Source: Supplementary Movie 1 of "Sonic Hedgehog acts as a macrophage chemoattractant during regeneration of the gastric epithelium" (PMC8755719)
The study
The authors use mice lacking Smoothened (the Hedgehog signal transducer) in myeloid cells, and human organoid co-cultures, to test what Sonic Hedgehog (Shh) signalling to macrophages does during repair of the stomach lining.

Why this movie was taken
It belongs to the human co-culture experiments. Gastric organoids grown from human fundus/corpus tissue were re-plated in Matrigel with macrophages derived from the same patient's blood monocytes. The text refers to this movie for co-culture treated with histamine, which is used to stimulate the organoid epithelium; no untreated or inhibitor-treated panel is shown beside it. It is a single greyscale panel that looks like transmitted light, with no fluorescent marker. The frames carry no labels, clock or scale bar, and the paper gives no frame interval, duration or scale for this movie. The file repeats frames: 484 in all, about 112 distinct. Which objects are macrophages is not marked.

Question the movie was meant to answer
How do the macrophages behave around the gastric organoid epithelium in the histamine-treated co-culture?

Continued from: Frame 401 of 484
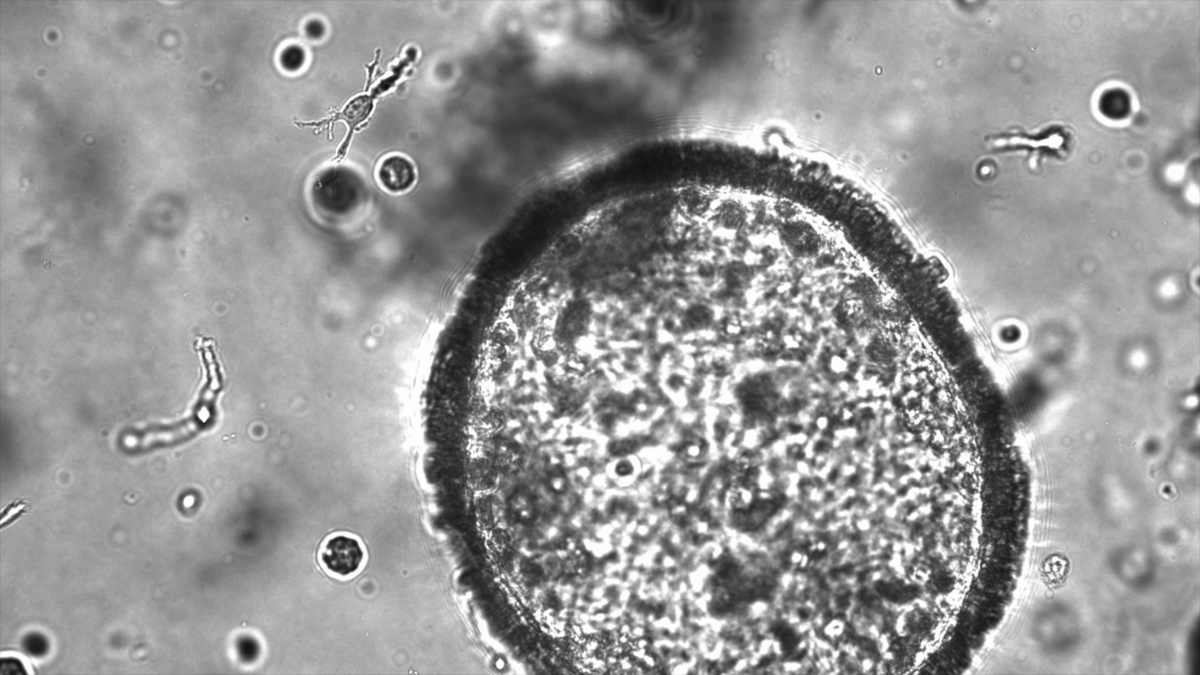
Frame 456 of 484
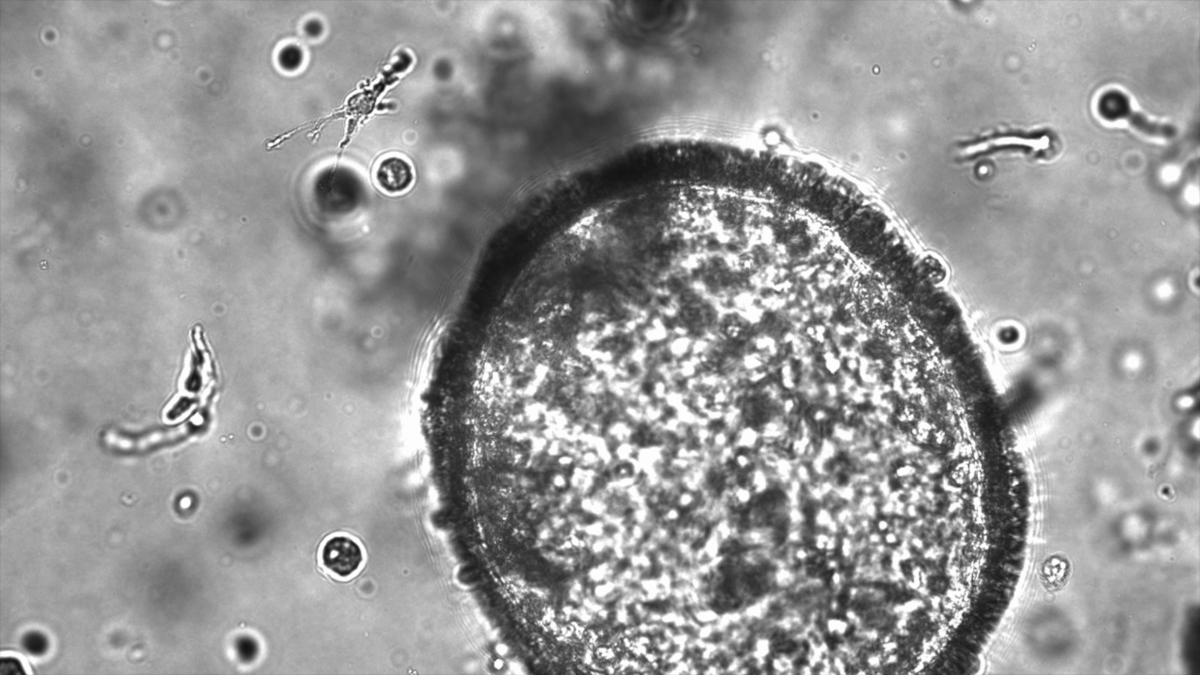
Motile macrophage-like cells are again gathering on another cell, not on the epithelium. A pair moves in from the far-left edge almost in tandem, climbs onto the mid-left cell and slides past its bend to the organoid-facing arm, where the two pack together. One soon slides back and leaves along the route, out of view for a time, while the other stays; then a small cell, probably the same one, returns and the arm carries two compact bodies once more. Seeing one on the route while one remains on the arm rules out a single cell pinched in two. Repeated arrivals by one route strengthen the idea of a shared track through the gel or a local attractant. Neither cell goes on to the organoid.

The upper-left cell lengthens its outer arms while its link to the round body thins to a strand, probably under tension. The upper-right cell stretches further toward the organoid without travelling. Near it, a round body twice shows an attached process, either its own or a visiting cell's.

The wall stays continuous and its shoulder persists. The rounded bodies on the lower-left and right basal surface stay in place, as attached cells or stable epithelial blebs would, while luminal clumps blur, probably from shifting depth.

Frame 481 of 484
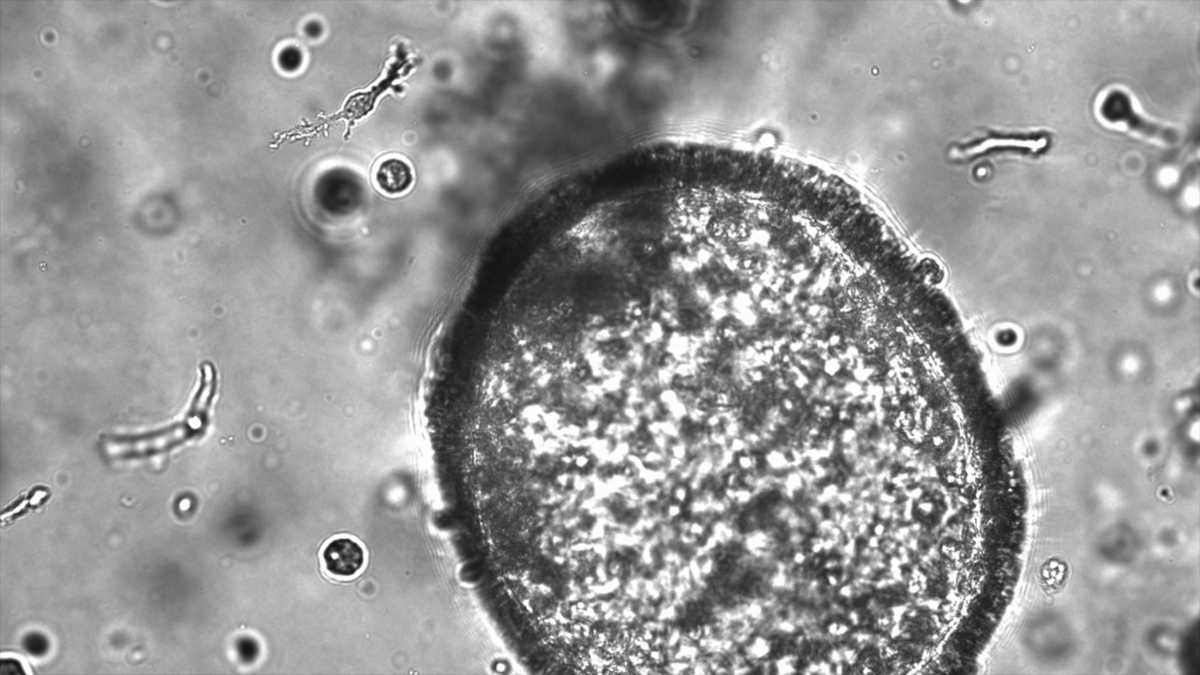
The motile cells abandon the mid-left cell and head away from the organoid. Both compact bodies first stay on its organoid-facing arm, then move quickly back past the bend. One appears just beyond the outer tip while another is still on the outer arm, so they leave in sequence as before. Finally the mid-left cell is bare and one small cell is at the far-left edge; the other has left the field or focal plane. Retracing the same route favours guidance along a shared track or the neighbour's surface over one-way attraction to epithelial Shh.

The upper-left cell loses its thin strand to the round body without engulfing it and sprouts fine side branches, so that contact was also temporary. The upper-right cell straightens without travelling. Beside the left flank, a blurred body becomes round just outside the wall, possibly a cell rounding up or changing depth.

The epithelium stays continuous, and the rounded bodies on its lower-left and right basal surface are still there. Overall, this movie shows active local probing, shuttling between cells, and one probable lasting attachment to the basal surface, but no collective recruitment; histamine's effect remains unresolved without a control.

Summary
A closed, thick-walled gastric epithelium sits in gel with unmarked cells that are probably macrophages. The basal surface faces them. Most spread cells extend and retract processes while their bodies stay nearly fixed, which fits actin-driven probing and actomyosin contraction. The upper-left cell repeatedly reaches one round body (about frames 61–81, 121–201 and 261–466), without visible engulfment. The upper-right cell alternates between compact and extended without travelling.

At least one small cell migrates from about frame 31 and two from frame 141. They shuttle between the field edge and the mid-left cell, sit on it, separate and finally retreat by 481. The cell beside the basal surface flattens onto it by frame 186 and fades by 231; a lobed cell is at or near the same site by 261, extends a process at 321–351, and a rounded body remains there from 396 to the end. The epithelium stays continuous, although its upper-left flank bends from about frame 81 and the organoid widens gradually. Elapsed time is unknown.

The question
The movie answers this partly. The macrophage-like cells are active around the epithelium, but most probe locally, and the clearest migration goes to and from another cell. One cell probably attaches to the basal surface and stays, losing and regaining visibility. A second rounded body appears on the right flank by 351, and the small cell above the organoid ends closer to the wall, perhaps because the wall moved outward. Slight accumulation at the basal surface is therefore possible, but widespread convergence or wall crossing is not seen. Focus changes, organoid widening and epithelial blebs could mimic contact. In other work Shh attracts macrophages to the infected stomach [PMC4218723], but without macrophage labels or an untreated or inhibitor-treated culture this movie cannot show that histamine or Shh caused any of it.

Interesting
1. Two motile cells repeatedly use one route to and along the mid-left cell, and a faint line stays in the gel along it when no cell is there. Macrophages in dense matrix can create paths by proteolysis [PMC4594015], so a remodelled track is plausible; a local attractant is the alternative. The repeated route is clear; its cause is not. Labelled matrix, protease or chemokine-receptor inhibitors, and removal of the mid-left cell would separate these.

2. The organoid becomes roughly a tenth wider (about 7–13% by level, frames 26 to 481), mostly before frame 351. Bodies on its left shift outward while those on its right barely move. Luminal secretion could swell it and push the gel, but its lower edge is cropped and drift or reshaping could contribute. I am moderately sure of the widening and unsure of swelling. Three-dimensional volume imaging with and without H2 or proton-pump blockers would test it.

3. Rounded bodies stand on the lower-left and right basal surface late in the movie. The lower-left one follows a protruding cell at the same place, so it is probably an attached macrophage; the right one could be a macrophage, epithelial bleb or extruding cell. CD68 and E-cadherin staining, or prelabelled macrophages followed through depth, would identify them.

